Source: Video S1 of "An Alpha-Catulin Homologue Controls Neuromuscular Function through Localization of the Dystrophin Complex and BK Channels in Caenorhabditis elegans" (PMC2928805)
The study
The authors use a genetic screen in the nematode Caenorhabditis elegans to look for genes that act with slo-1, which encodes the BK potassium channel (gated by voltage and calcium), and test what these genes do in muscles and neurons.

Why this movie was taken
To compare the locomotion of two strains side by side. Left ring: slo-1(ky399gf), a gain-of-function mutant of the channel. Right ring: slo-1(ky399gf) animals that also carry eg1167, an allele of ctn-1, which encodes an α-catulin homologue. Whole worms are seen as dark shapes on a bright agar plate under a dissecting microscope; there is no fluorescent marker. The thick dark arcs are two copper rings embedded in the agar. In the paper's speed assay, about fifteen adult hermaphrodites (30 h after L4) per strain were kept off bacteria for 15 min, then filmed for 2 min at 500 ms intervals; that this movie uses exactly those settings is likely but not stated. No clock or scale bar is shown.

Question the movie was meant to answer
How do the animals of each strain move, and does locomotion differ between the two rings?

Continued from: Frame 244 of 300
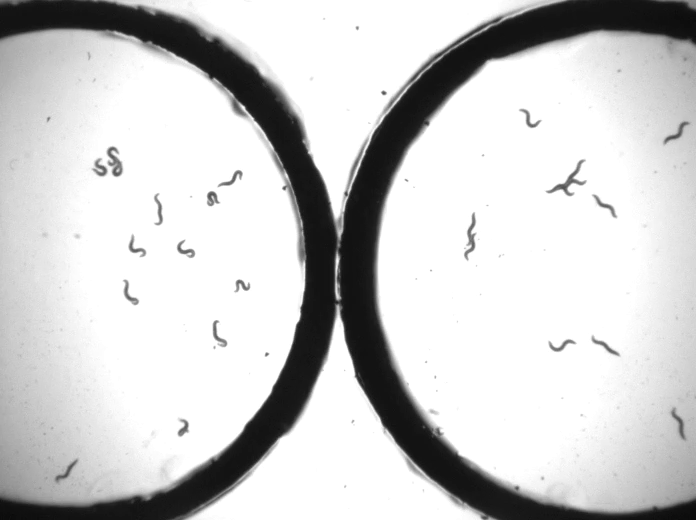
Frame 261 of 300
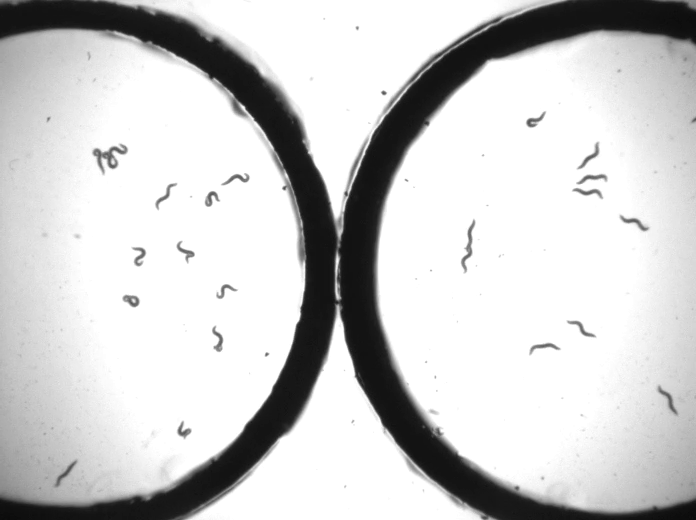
The slo-1(gf);ctn-1 animals untangle from a cluster by crawling, so close contact does not stop their wave. Three overlapping siblings slide apart into separate, nearly parallel worms, each advancing roughly half to two thirds of a body length. The overlapping pair also slides nearly into line, mainly because the lower animal moves on. Four others cover about 0.45 to 0.85 body length, and one crawls out of the field. The uppermost goes from an open wave through a hook into a closed loop, probably a turn; one end now projects, but full release is not yet seen.

In slo-1(gf), opposing muscle straightens some bends: one animal hooks and then re-extends into an S, and two others open from a hook and a tight fold into S shapes. Meanwhile an L-shaped sibling closes into a ring, and the small hooked animal curls tightly and only partly loosens. Shifts reach about half a body length at most, and the lowest animal stays open but nearly still. Weak drive and poor sequencing under excess SLO-1 current remain the likely explanation.

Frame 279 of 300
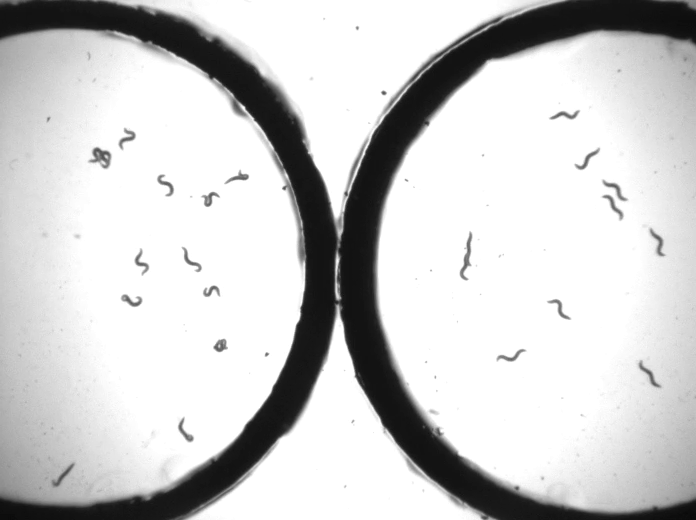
The slo-1(gf);ctn-1 animals keep their waves through turns and changes of heading. The uppermost animal releases its loop almost at once, supplying the release missing from the last note, then crawls about 0.8 body length. Six others cover about 0.65 to 0.85 body length; two of these curve side by side along the same path. One sibling advances about a quarter of a body length and then slips back close to its start, open bends intact, probably a brief reversal. The overlapping pair slides further together, so its small net travel partly reflects two bodies in contact.

In slo-1(gf), opposing muscle opens several bends: a tight fold becomes a J, a mid-ring animal extends into a wave, and one of the touching group pulls away as an S. Meanwhile another closes from a hooked shape into a tight knot, and a neighbour's curled end tightens. Shifts reach at most about half a body length, and the lowest animal barely moves. Relaxation without sustained propagation still fits excess SLO-1 current, relieved by altered CTN-1.

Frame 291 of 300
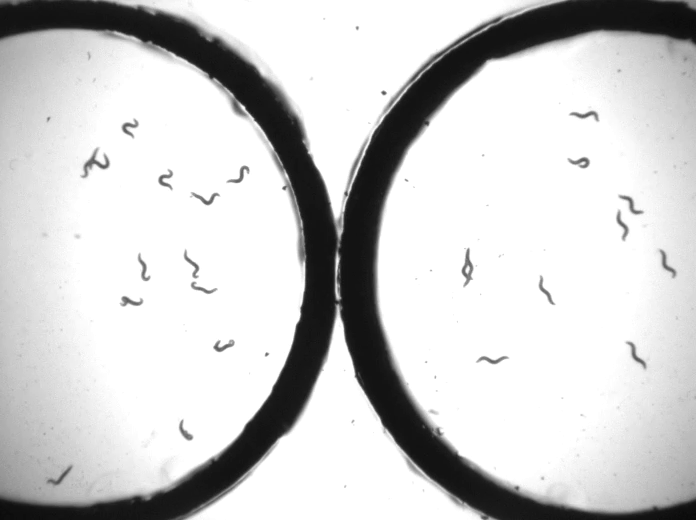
Several slo-1(gf) animals uncoil again, and again gain little ground. The knotted animal stays closed at first, then opens into a hook with one curled end. The tight fold spreads into a shallow wave, a curled end opens to make an S, and an arched sibling extends until it reaches its neighbour. Others keep or deepen their bends, so the release is not shared by the whole group. Opposing muscle can therefore still end bends, yet shifts stay within about half a body length and the two lowest animals hardly move. Excess SLO-1 current probably limits both drive and sequencing.

Seven slo-1(gf);ctn-1 animals crawl about 0.5 to 0.6 body length in this short interval with waves intact. Another bends from an open wave through a hook into a closed loop and is just loosening, probably a turn. The overlapping pair bow apart at mid-body, so each keeps its own bending phase despite contact.

Altered CTN-1 thus goes with sustained propulsion. Without wild-type or ctn-1 single mutants here, the movie cannot show whether it acts through SLO-1 or raises excitability independently.

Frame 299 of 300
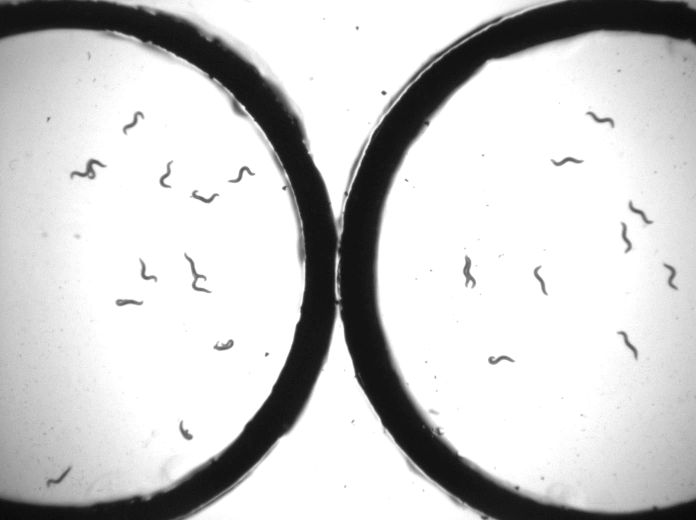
The slo-1(gf);ctn-1 animals end as they began, converting alternating bends into travel. The looped animal unrolls promptly into a shallow wave and crawls off, supplying the release missing from the last note. Six siblings advance about 0.3 to 0.4 body length in this very short interval. The lowest stops, backs up about a fifth of a body length along its recent path, and curls the end that had been leading into a hook. That end is probably the head, so this looks like a reversal leading into a turn. The overlapping pair closes its mid-body gap while two ends splay apart, so both are still bending.

In slo-1(gf), the uppermost animal and a C-shaped neighbour lengthen, but the hooked lower one stays curled and another folds one end back on itself. Bends thus still come and go without travel, and the two lowest remain nearly still. Throughout, altered CTN-1 accompanies sustained wave propagation, probably by relieving excess SLO-1 damping, whereas slo-1(gf) muscles bend and relax without sustained propulsion. Whether neurons, muscle or both are responsible needs tissue-specific tests. In other work on a different suppressor of the same slo-1(gf) allele, putting the gene back in neurons, but not in muscle, returned the sluggish movement [PMC5295816].

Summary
Crawling needs motor neurons and body-wall muscle to alternate dorsal and ventral contraction and pass each bend along the body. SLO-1 damps this circuit by letting potassium out. At frame 1, most slo-1(gf) animals are looped or hooked, while most slo-1(gf);ctn-1 animals hold shallow waves.

Throughout, slo-1(gf) animals repeatedly coil and uncoil, with a median shift of about 0.1 body length between notes and never clearly more than half. The disc-forming animal is near its starting place at frame 299, having opened and re-closed on the way (frames 201–226). Double mutants move about 0.55 body length (median) in the same intervals, at best about one. They also fold into loops and release them (frames 74–91, 226–244, 291–299), and sometimes back up (frames 244, 299).

Opposing muscle can end bends in both strains, but only the double mutants regularly resume travel. Excess SLO-1 current probably weakens drive and sequencing. Real time is uncertain: the file repeats images, so its 300 frames hold only about 120 distinct ones. They would span about 60 s at 500 ms each, or a full 2 min assay if each stands for a second.

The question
Locomotion clearly differs between the rings. slo-1(gf) animals coil, hook and re-bend with little progress, although they are not paralysed and some drift slowly. slo-1(gf);ctn-1 animals sustain sinusoidal crawling, broken by turns, brief reversals and pauses. Frame 1 shows the difference in posture, which persists: separate slo-1(gf) animals are compactly bent in nearly half of the observations, double mutants in about one in twenty. The intervals ending at frames 19, 91, 201 and 261 show the difference in travel, roughly five-fold at the median.

The movie answers the behavioural question clearly, in body lengths rather than speed: there is no scale or clock, and animals cross paths and leave the field. It only partly addresses gene function. eg1167 accompanies suppression of the slo-1(gf) defect, but without wild-type and ctn-1 single mutants, the degree of rescue, the mechanism and the tissue remain open here. In other work, CTN-1 binds SLO-1 and organizes it at presynaptic terminals, and a hyperactive dgk-1 mutation does not suppress slo-1(gf) sluggishness [PMC4411755], which argues that more excitation alone need not be enough.

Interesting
1. Open posture does not guarantee propulsion. The lowest slo-1(gf) animal stays open yet advances only about 0.4 body length from frames 201 to 299. Low motor drive could be separate from coiling, but this animal also lies within about a body length of the copper, which could hold it back. I am fairly confident of the observation, less so of the cause. Tracking curvature with motor-neuron and muscle calcium, plus tissue-specific slo-1(gf) expression, away from copper, would test it.

2. Several slo-1(gf) animals uncoil in the same intervals (most clearly those ending at frames 126 and 201). A shared vibration might briefly raise arousal and overcome the damping, but the coincidence is not clearly greater than when the animals' time courses are shuffled against each other, so chance is a sufficient explanation. Controlled plate taps with more animals would decide.

3. Double mutants still make deep, sometimes closed loops, usually released promptly. These may be food-search turns, residual SLO-1 damping or an effect of ctn-1 itself. Dystrophin-complex mutants, in other work, bend the head excessively [PMC2788698]. The loops are clear; their cause is uncertain. Comparing turn rate and depth in wild type and ctn-1 singles, on and off food, with ctn-1 restored in neurons or muscle, would separate these.

